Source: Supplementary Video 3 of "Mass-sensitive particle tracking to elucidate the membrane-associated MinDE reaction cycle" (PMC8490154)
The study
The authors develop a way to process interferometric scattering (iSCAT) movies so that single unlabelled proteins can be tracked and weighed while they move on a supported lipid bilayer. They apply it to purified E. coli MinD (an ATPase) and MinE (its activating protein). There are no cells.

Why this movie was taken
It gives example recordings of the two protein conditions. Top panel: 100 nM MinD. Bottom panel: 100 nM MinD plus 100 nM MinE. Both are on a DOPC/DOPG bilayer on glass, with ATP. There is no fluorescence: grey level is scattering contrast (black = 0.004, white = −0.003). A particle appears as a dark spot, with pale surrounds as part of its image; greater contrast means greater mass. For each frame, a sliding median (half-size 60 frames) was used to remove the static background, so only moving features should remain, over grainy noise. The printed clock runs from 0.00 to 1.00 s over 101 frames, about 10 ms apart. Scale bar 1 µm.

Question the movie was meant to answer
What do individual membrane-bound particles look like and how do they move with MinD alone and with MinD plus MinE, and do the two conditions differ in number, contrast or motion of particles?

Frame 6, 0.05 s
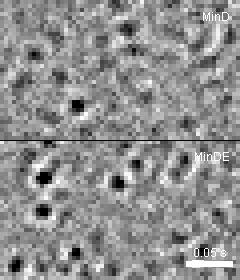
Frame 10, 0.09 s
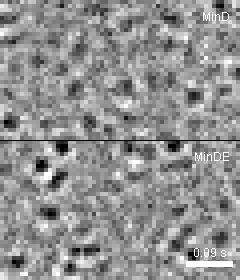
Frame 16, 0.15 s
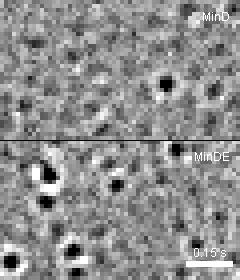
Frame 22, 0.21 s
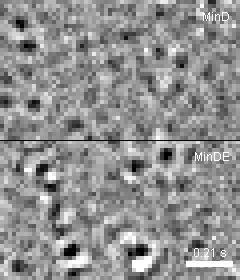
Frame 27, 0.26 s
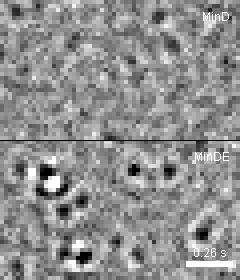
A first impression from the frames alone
One small central place is used repeatedly, alternately dark and pale, over 0.75 s. Seen: by eye, a mark falls on the same place within about one image pixel (roughly 0.1 µm) at many times. It is pale at 0.02 s, dark at 0.05, 0.14 and 0.15 s, weaker at 0.17 s, pale at 0.28 s, dark at 0.45 s, pale at 0.62 s and dark at 0.77 s. My notes treated the early marks as imprints of free diffusers and never lined up the later ones. Inference: a complex diffusing at 0.2 µm²/s spreads about 0.7 µm in 0.6 s, so repeated return to one pixel-sized spot suggests a preferred site. It could be a bilayer defect or PG-rich patch that captures MinDE complexes, or an immobile MinDE nucleus whose partners come and go. A static glass scatterer with imperfect subtraction, or a tethered particle changing height, could also do this. The notes' rejection of fixed sites should be reopened.

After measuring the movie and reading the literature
One fixed membrane spot blinks in place
In a one-second recording of MinD and MinE on an artificial membrane, one fixed spot about a tenth of a micrometre wide became dark at least six separate times, more tightly than simulated free diffusion gave, and seemed to change in place; why it does so is untested.

What cannot be tested comes first. There is one MinDE recording of one second, with no unfiltered data, no view of the same field before protein and no tracer lipid. Cause and repeatability are open. The strict pattern occurs at one site here and in 0 of 4 comparison panels, all with fewer spots.

The sighting itself holds. At 9 of 9 named times the mark is present with the stated sign, and it is pale again near frames 88-97. Its pixel varies most in the usable MinDE panel.

Many dark/pale switches are not remarkable: freely diffusing particles passed through the same median give up to 18. Nor is a single-spot pattern alone, since simulations with slightly fewer switches match it. Tightness is unusual. Seventeen dark detections lie within one 84 nm pixel and one in the ring out to 2.5 pixels, a score of 8.5. None of 237 simulated free-diffusion panels reached it (maximum 2.60), including 69 with binding, unbinding and mass changes. I chose this score after seeing the site but maximised it over each panel.

The pale phases need no second object. The median background can hold an occupant that has gone, a bias the authors describe for locally staying particles.

How does the spot fill and empty? I simulated two routes. Sideways capture of diffusing particles, the first reader's idea, reached the score in 0 of 58 runs and almost always showed a neighbour beside each event. A spot switching on and off in place reached it in 24 of 59 runs. In the movie a neighbour flanked 3 of 18 arrival and departure frames, fewer than the 6.7 expected (p 0.04). This favours change in place, from few events and one trap design. It is not a perfect match: 35 of 59 on/off runs fall short, and the real spot is less pure than most of them.

Change in place could mean complexes landing from solution, an immobile MinDE nucleus exchanging partners, or a tethered particle moving in height. I cannot separate these. The size, about 200 kDa, is inferred from clipped contrast. Shared flicker is unlikely but two of nine hotspots correlate nominally.

The source figures opened for MinDE are pooled plots and a scheme, with no spatial map. The nearest opened papers share the filter and mention stationary tracks or uneven mobility. New here is one example, not a class. The unfiltered full recording, with a protein-free view of the field, would decide.

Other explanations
1. Lateral capture: a bilayer defect or PG-rich patch catching diffusing complexes, the reader's first idea (about 18%). Against: 0 of 58 simulated traps reached 8.5 (max 3.5), and neighbours flanked 104 of 108 and 57 of 70 simulated events, against 3 of 18 here. Open: one trap design only (0.15 µm capture radius, D 0.1-1 µm²/s).
2. Chance revisits by free or slow diffusers plus the median (about 10%). For: switch counts alone are ordinary (simulations up to 18; real maximum 13, at another pixel) and rank-1 at 7 or more switches is matched (0.54). Against: tightness, 0 of 237.
3. Confined particle in a 0.1-0.5 µm corral: max score 1.79 in 32 runs at D 0.2. About 2%.
4. Static scatterer with drift, vibration or focus change (about 5%). Against: monopole not dipole; correlations with nine hotspots -0.39 to +0.37 with no common sign. For: two of nine have p at or below 0.02, so some shared flicker is not wholly excluded. The MinD panel is a separate recording.
5. One particle hopping to row 6, column 33, about 0.5 µm away: correlation -0.19, null fraction 0.26. Not supported, not excluded.
Within the best explanation, solution landing, nucleus turnover and height change are mutual rivals with no test available.

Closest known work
Nearest opened: PMC8490154 (source). Same movie, same median bias for locally staying particles; membrane attachment, release and subunit exchange of MinDE over tens to hundreds of ms. Differs: pooled over trajectories, no fixed repeatedly occupied site in what I read.
PMC8490153 (opened, passages): same sliding-median method on dynamin; notes immobilised particles cannot be used to assess localisation precision; discarded 2 of 343 tracks as too stationary. No one-site recurrence in the passages read.
PMC11957375 (opened, passages): lipid mobility heterogeneity in supported bilayers; cites nanoscale defects as a proposed cause but reports no localised slow spots.
PMC4997016, PMC5964363, PMC12597221 (search abstracts only): iSCAT of labelled lipids, substructure or transient confinement.
Left as new: one example of unlabelled MinDE-sized signal recurring at one fixed point. Seven literature searches; absence in them is not proof of absence.

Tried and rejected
- Switch count as proof: free diffusers reach 18.
- Rank-1 fraction as sole proof: matched at 7 or more switches (0.54).
- My earlier preference for a pinning site without regard to route: sideways capture failed, 0 of 58.
- By-eye arrivals and departures (2 of 19): replaced by automated picking, 3 of 18, p 0.04.
- A general lattice of sites: recurrence enrichment without this site 1.17, near the simulated upper end.
- Other MinDE hotspots: inside/annulus 15/8, 15/10, 22/17, within or near simulated scores.
- Shuttling with a second spot: not significant.
- Soft corral: max 1.79 in 32 runs.
- Centre coincidence of 0.1 px as independent evidence: withdrawn as partly selected.

